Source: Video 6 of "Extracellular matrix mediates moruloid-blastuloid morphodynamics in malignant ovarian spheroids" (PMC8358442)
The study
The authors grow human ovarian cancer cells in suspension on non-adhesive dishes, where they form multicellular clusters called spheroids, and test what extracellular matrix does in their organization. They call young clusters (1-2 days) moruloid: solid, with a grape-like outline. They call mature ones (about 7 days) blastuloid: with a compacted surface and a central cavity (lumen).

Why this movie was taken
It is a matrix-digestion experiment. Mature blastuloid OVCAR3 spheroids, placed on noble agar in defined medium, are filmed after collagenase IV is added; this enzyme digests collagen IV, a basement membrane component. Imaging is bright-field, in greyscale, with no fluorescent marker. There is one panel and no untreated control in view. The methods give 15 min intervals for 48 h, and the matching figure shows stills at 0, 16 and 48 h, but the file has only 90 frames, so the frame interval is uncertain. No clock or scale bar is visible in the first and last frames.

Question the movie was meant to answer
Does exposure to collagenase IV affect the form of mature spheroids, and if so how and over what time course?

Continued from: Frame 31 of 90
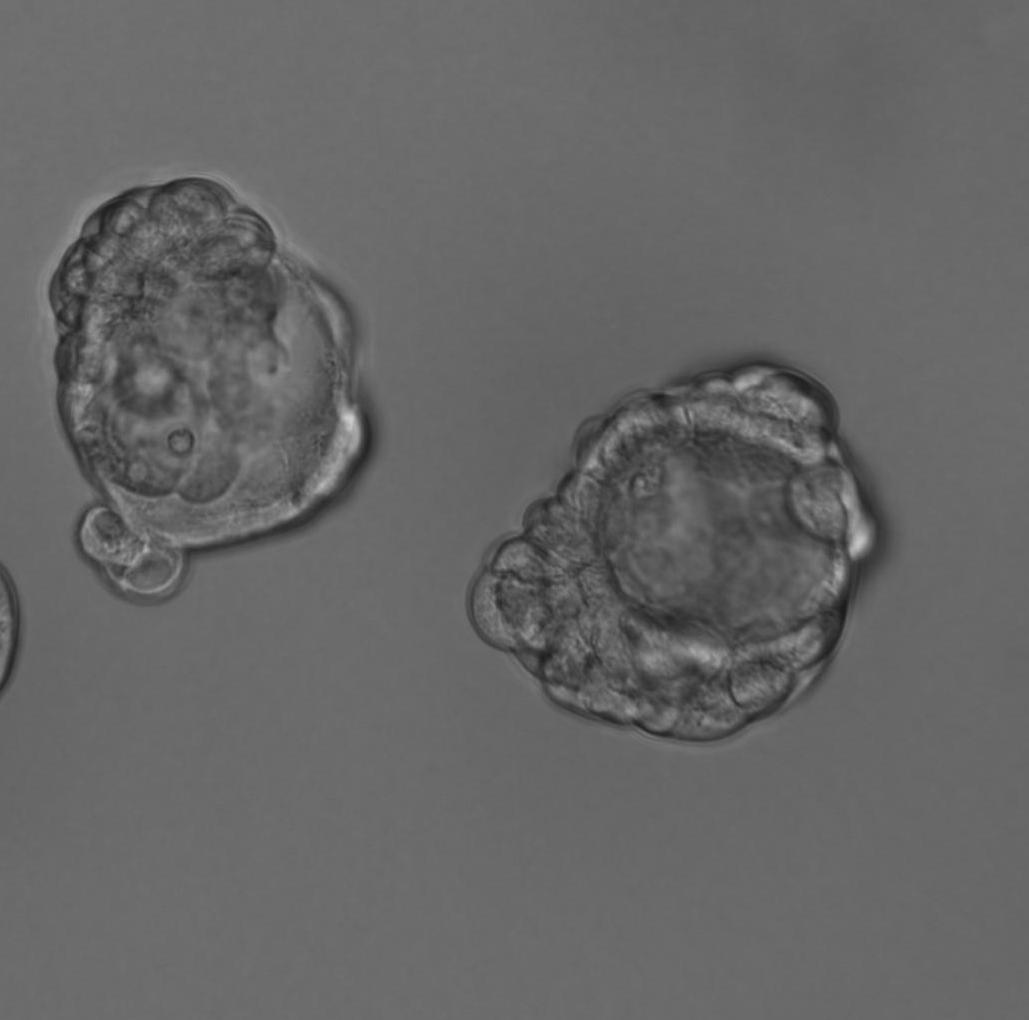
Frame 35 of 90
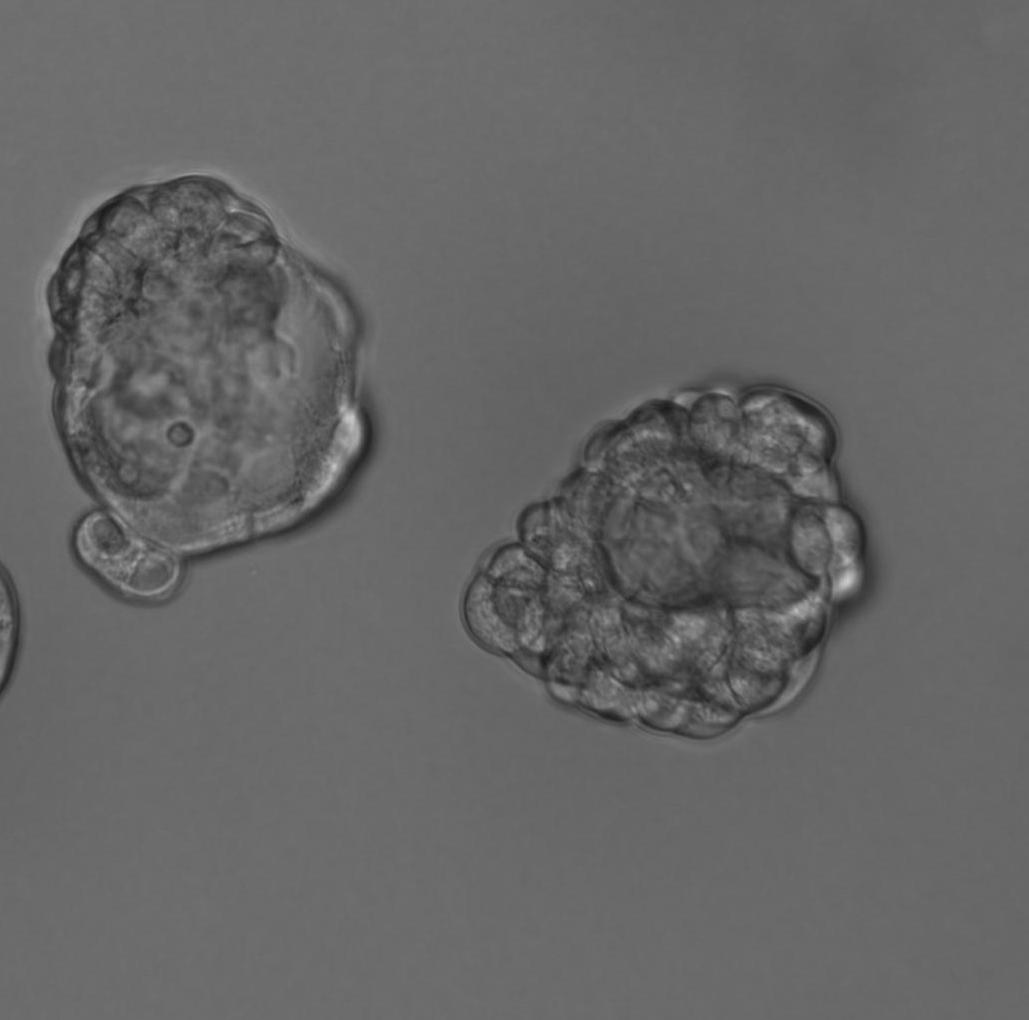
The larger shell keeps deflating and does not regain its compact surface, so the single-step collapse noted earlier was only its start. Over the next two frames the upper wall sinks inward and thickens, and its cells round into a row of separate bulges. The lumen then loses size more slowly, and its edge becomes angular and drawn toward the far wall, as expected of a slack cavity whose cells, not fluid pressure, set its shape. In the last step the outline draws in by another 4–5%, mostly at the far and upper sides, so deflation has not ended. The wall cells by the inward dome now bulge outward.

The smaller shell had re-smoothed its flanks soon after its own collapse. The larger one stays scalloped, which suggests a persistent leak, slower secretion or weaker basal restraint; collagenase could favour the last. No cells detach, so adhesion holds.

The smaller shell refills to the size it had before its collapse, with a scalloped mound, while the two-lobed mass near its wall fades, making a focus effect more likely than lasting inward rounding.

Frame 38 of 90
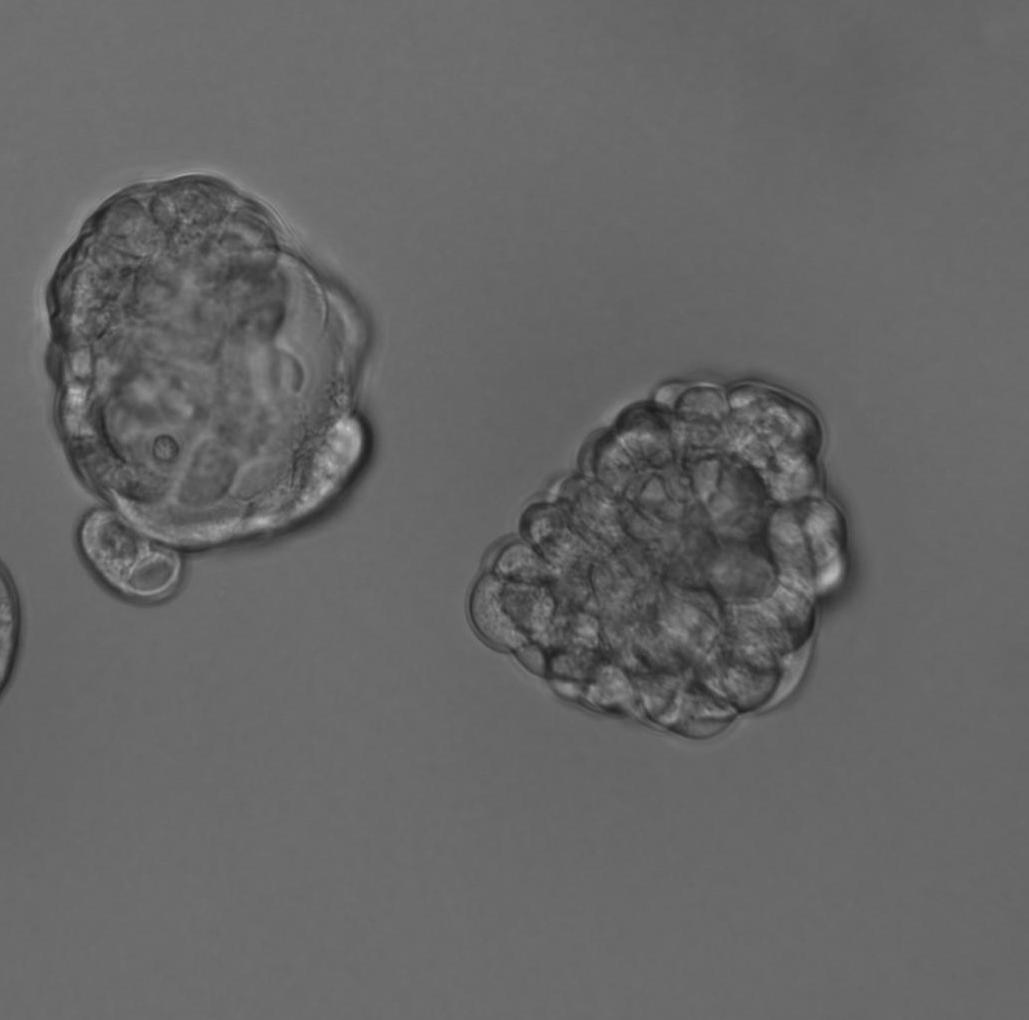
The initially larger shell loses most of its remaining lumen in a second collapse. Over two frames its angular lumen first rounds out and looks slightly wider, which might mean that secretion briefly restores some tension; but the outline shrinks about 2% meanwhile, so reshaping of the cavity explains it as well as refilling. Then, within one frame step, the lumen shrinks to an irregular remnant near the inward dome, the far side draws in, and cells from the lower and side walls crowd into the former cavity. Either a slow leak that never sealed or repeated leak and reseal would fit, and contraction could also expel the fluid. The surface stays scalloped throughout. Weakened basal restraint from collagenase is a plausible addition, unproven without a control in view. The cells remain attached.

The smaller shell stays inflated through that step, and its mound contour becomes slightly smoother. A rounded cell in its side wall stands out more, but without detaching.

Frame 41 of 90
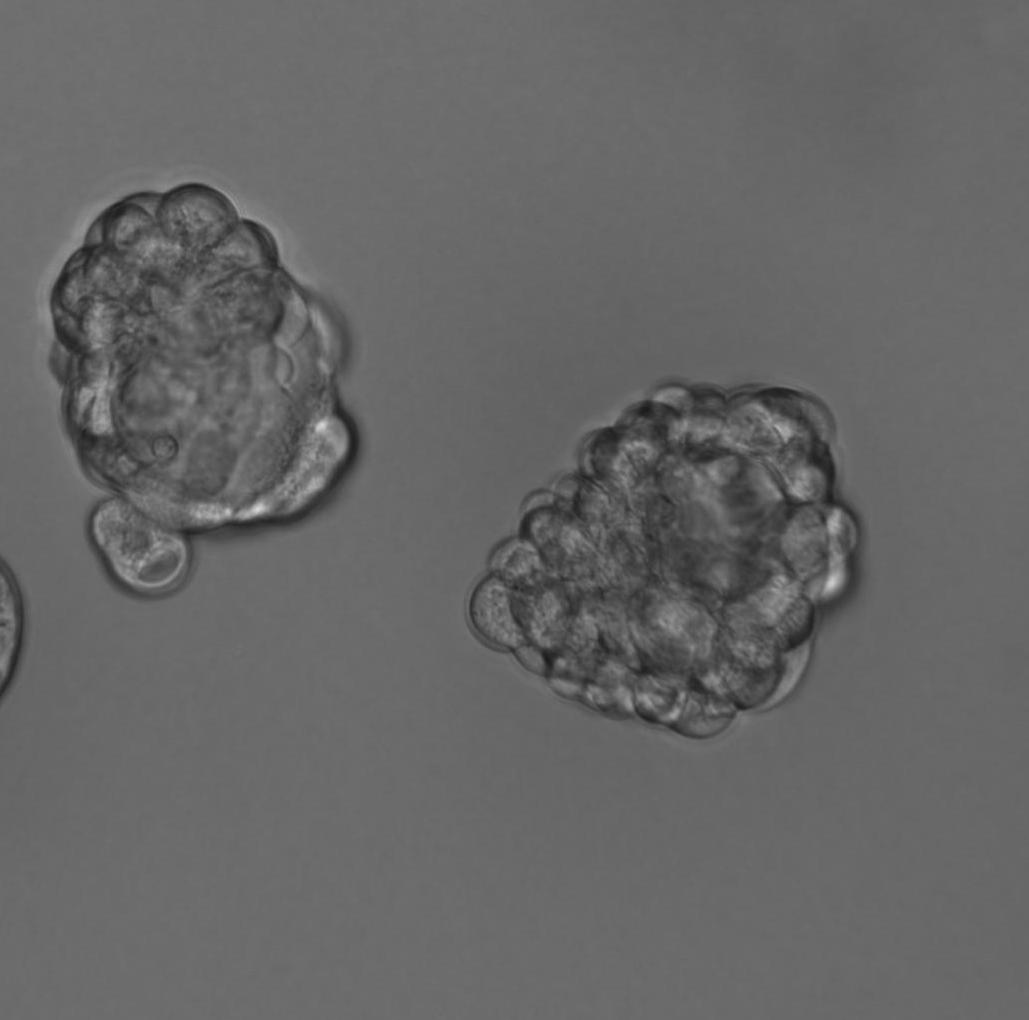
The smaller shell collapses a second time, so it too cycles between filling and sudden fluid loss, probably through transient junctional leaks. It stays inflated, widening very slightly, until the last frame step, when its outline shrinks about 13%, the lumen narrows and the wall thickens. Cells of the mound and adjoining flank immediately spring into separate, rounded bulges. Their smoother contour beforehand was therefore probably stretch flattening loosely held cells, not renewed compaction. Weaker basal restraint after collagenase would let such cells round up as soon as tension falls, though blastuloid cells elsewhere also change from flat to columnar when an untreated lumen collapses (PMC12590526), and active contraction could drive the change. A reduced lumen persists, and no cells detach.

The larger shell first partly refills: over two frames its irregular remnant reopens into a rounder, modest cavity and the outline grows by 3–4%, so secretion and resealing evidently still work, yet the surface remains scalloped. In the last step it loses that gain, at the same moment as its neighbour's collapse. As at the smaller shell's first collapse, the shared timing leaves room for a common disturbance or a gap in the recording, besides local leaks.

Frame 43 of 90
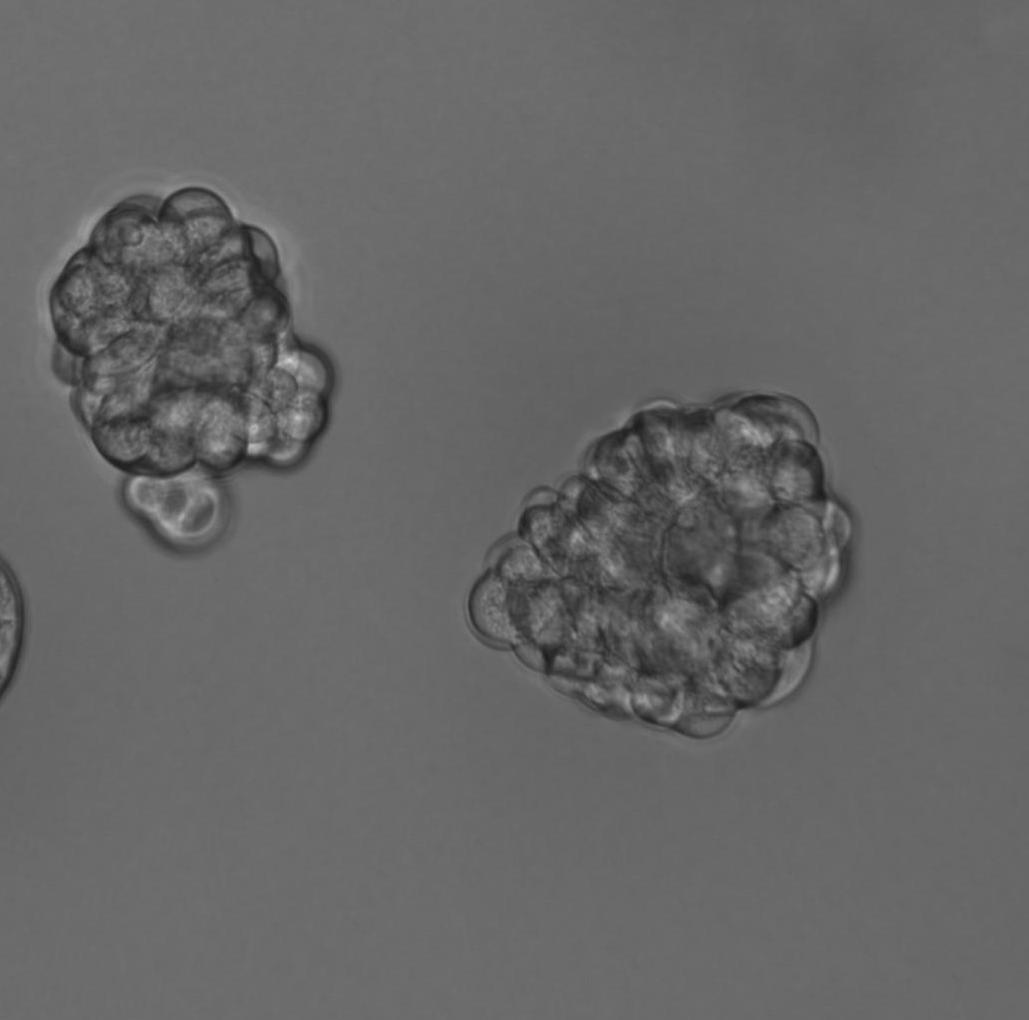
The smaller shell undergoes its deepest collapse yet, probably by another sudden escape of lumen fluid. Its cavity first stays wide; then, within one frame step, it shrinks to at most a small, indistinct space while the thin wall opposite the mound is drawn toward it, carrying the attached cluster along. The mound hardly moves, so the stretched wall accounts for most of the shortening. Its flattened cells become plump lobes, and the side wall bunches into a grape-like group. Such shape change fits elastic recoil after pressure loss, with active contraction an alternative. Weakened collagen IV restraint could make leakage and rounding easier, but the earlier refilling means this may not be permanent.

The larger shell loses its brief refill more gradually: its lumen narrows over both frames as surrounding cells thicken inward, and its outline shrinks only slightly. Both shells now look closer to solid, moruloid-like clusters, yet no cells disperse, so cell–cell adhesion outlasts the open lumen and smooth surface.

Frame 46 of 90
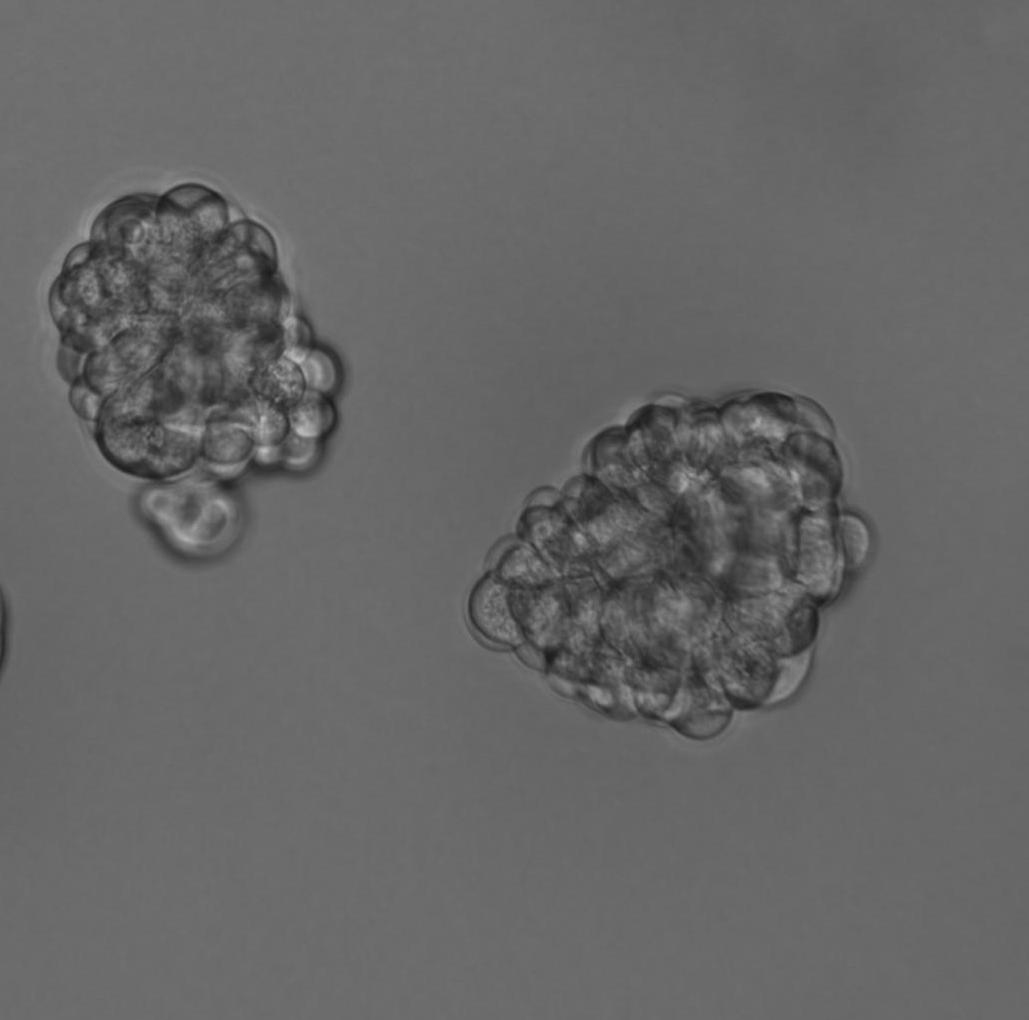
Both deflated shells begin to re-expand slightly, each outline growing about 4%, so neither epithelium has wholly lost its ability to hold fluid. In the larger spheroid the far wall moves outward, mostly in the first frame step, a paler but poorly bounded space opens behind it, and one wall cell there lengthens along the wall. This fits secretion stretching a resealed epithelium, though a focus shift blurs the lumen edge. A neighbouring cell bulges further outside that wall yet stays attached, so it is probably losing basal restraint or lateral contact.

In the smaller spheroid no clear cavity returns. The grape-like side group resolves into more separate spheres, and a cleft appears inside the lower wall. Because rounding continues while the outline grows, recoil alone explains it less well; weakened matrix restraint or slow cell rearrangement could contribute.

A third spheroid, only partly in view at the field's edge, had been bulging gradually farther in since the start and now withdraws within one frame step. Slow growth followed by sudden loss matches the filling and collapse of its neighbours, although drift is possible.

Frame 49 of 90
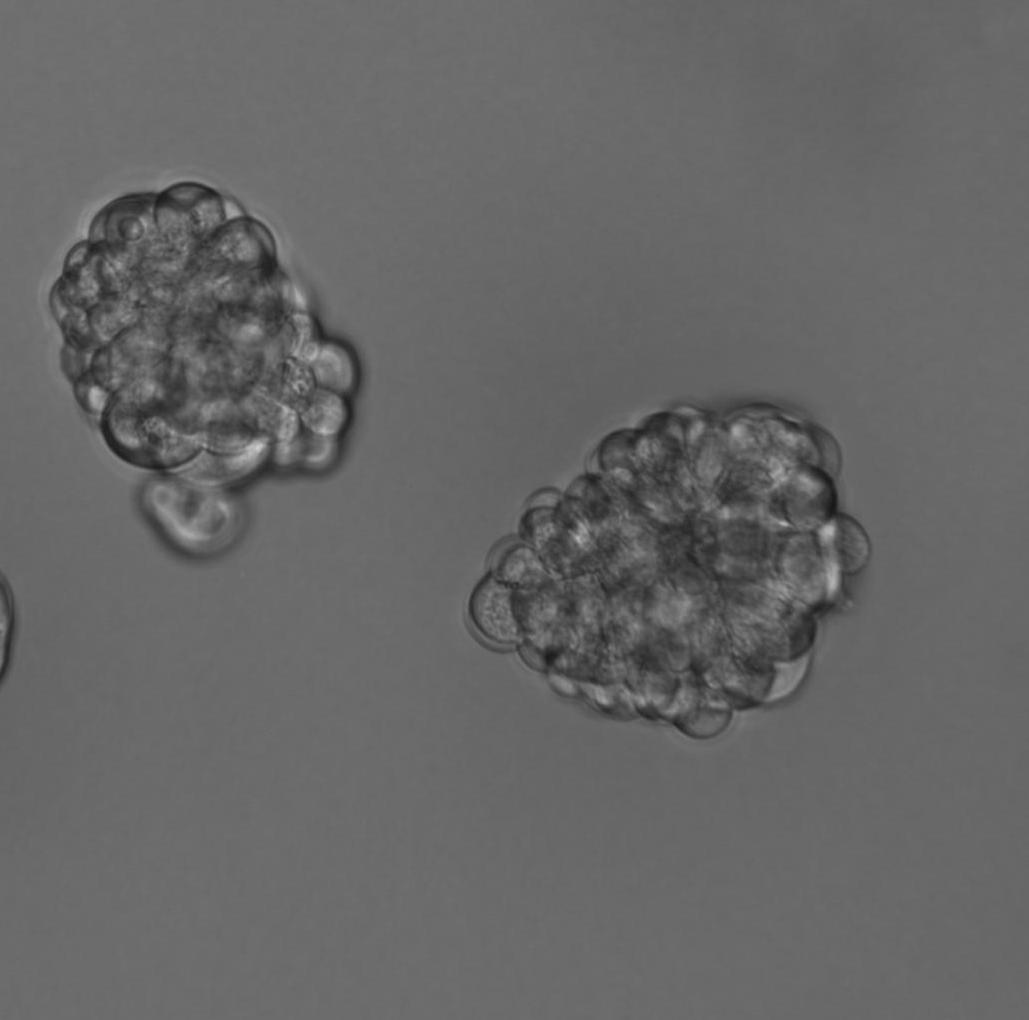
The smaller shell keeps re-expanding slowly while the larger one deflates again, so from here their cycles part. In the smaller spheroid the side wall moves outward, carrying its grape-like cells, and a plump lower-wall cell gives way to a broad, smooth arc. That fits renewed secretion stretching the epithelium, though cell rearrangement or focus could contribute because no clear lumen is visible. The mound stays scalloped, so loosening persists even as neighbouring wall stretches.

The larger shell's refill ends with its upper wall drawing in, mostly in the last frame step, and its pale inner space becoming less distinct. The far-wall cell that had lengthened shortens, then rounds inward, leaving a bright gap beneath the outer bulging cell. Recoil after a small leak probably pulls these layers apart; weaker matrix restraint may help. The outer cell remains attached.

The third spheroid's edge gradually returns, making collapse and refilling more plausible, although drift remains possible.

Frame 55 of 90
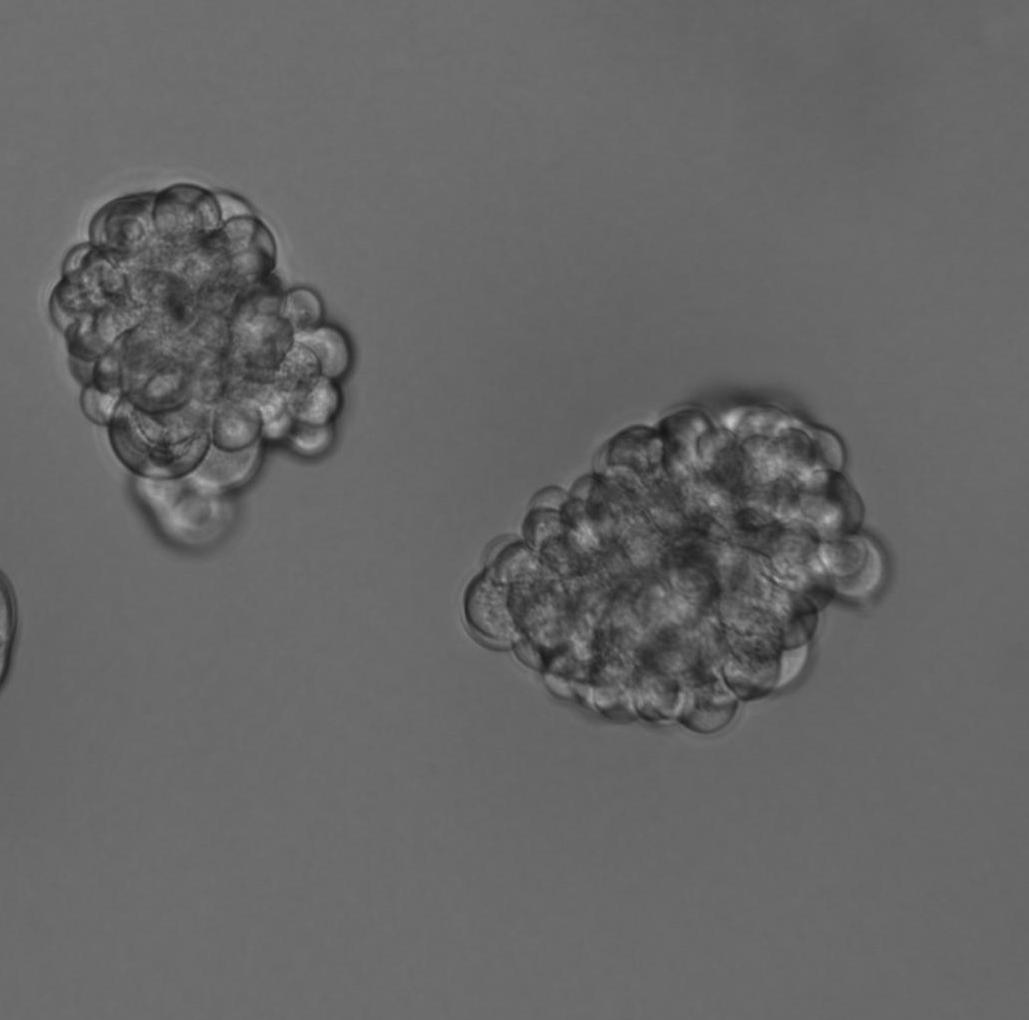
The smaller shell's re-expansion proves short-lived, and its cells now settle into a grape-like, moruloid-looking form. Mostly in one early frame step, its side wall draws in slightly, a small cell pops out at the upper end of the side group, and the smooth lower-wall arc gives way to a distinct sphere. A minor fluid loss with recoil would fit. Clefts then keep deepening gradually while the outline barely shrinks, which recoil alone explains poorly; loss of basal restraint after collagenase, leaving cortical tension to round each cell, is plausible but uncontrolled. An oval body that becomes distinct inside near the lower wall may be a cell or a small cavity.

In the larger shell, the far wall moves outward and closes the gap beneath the outer cell, which first flattens, then bulges further than before yet stays attached. Refilling or rearrangement could drive this, since no clear lumen reopens. Neither cluster sheds cells, so adhesion still outlasts the compact surface.

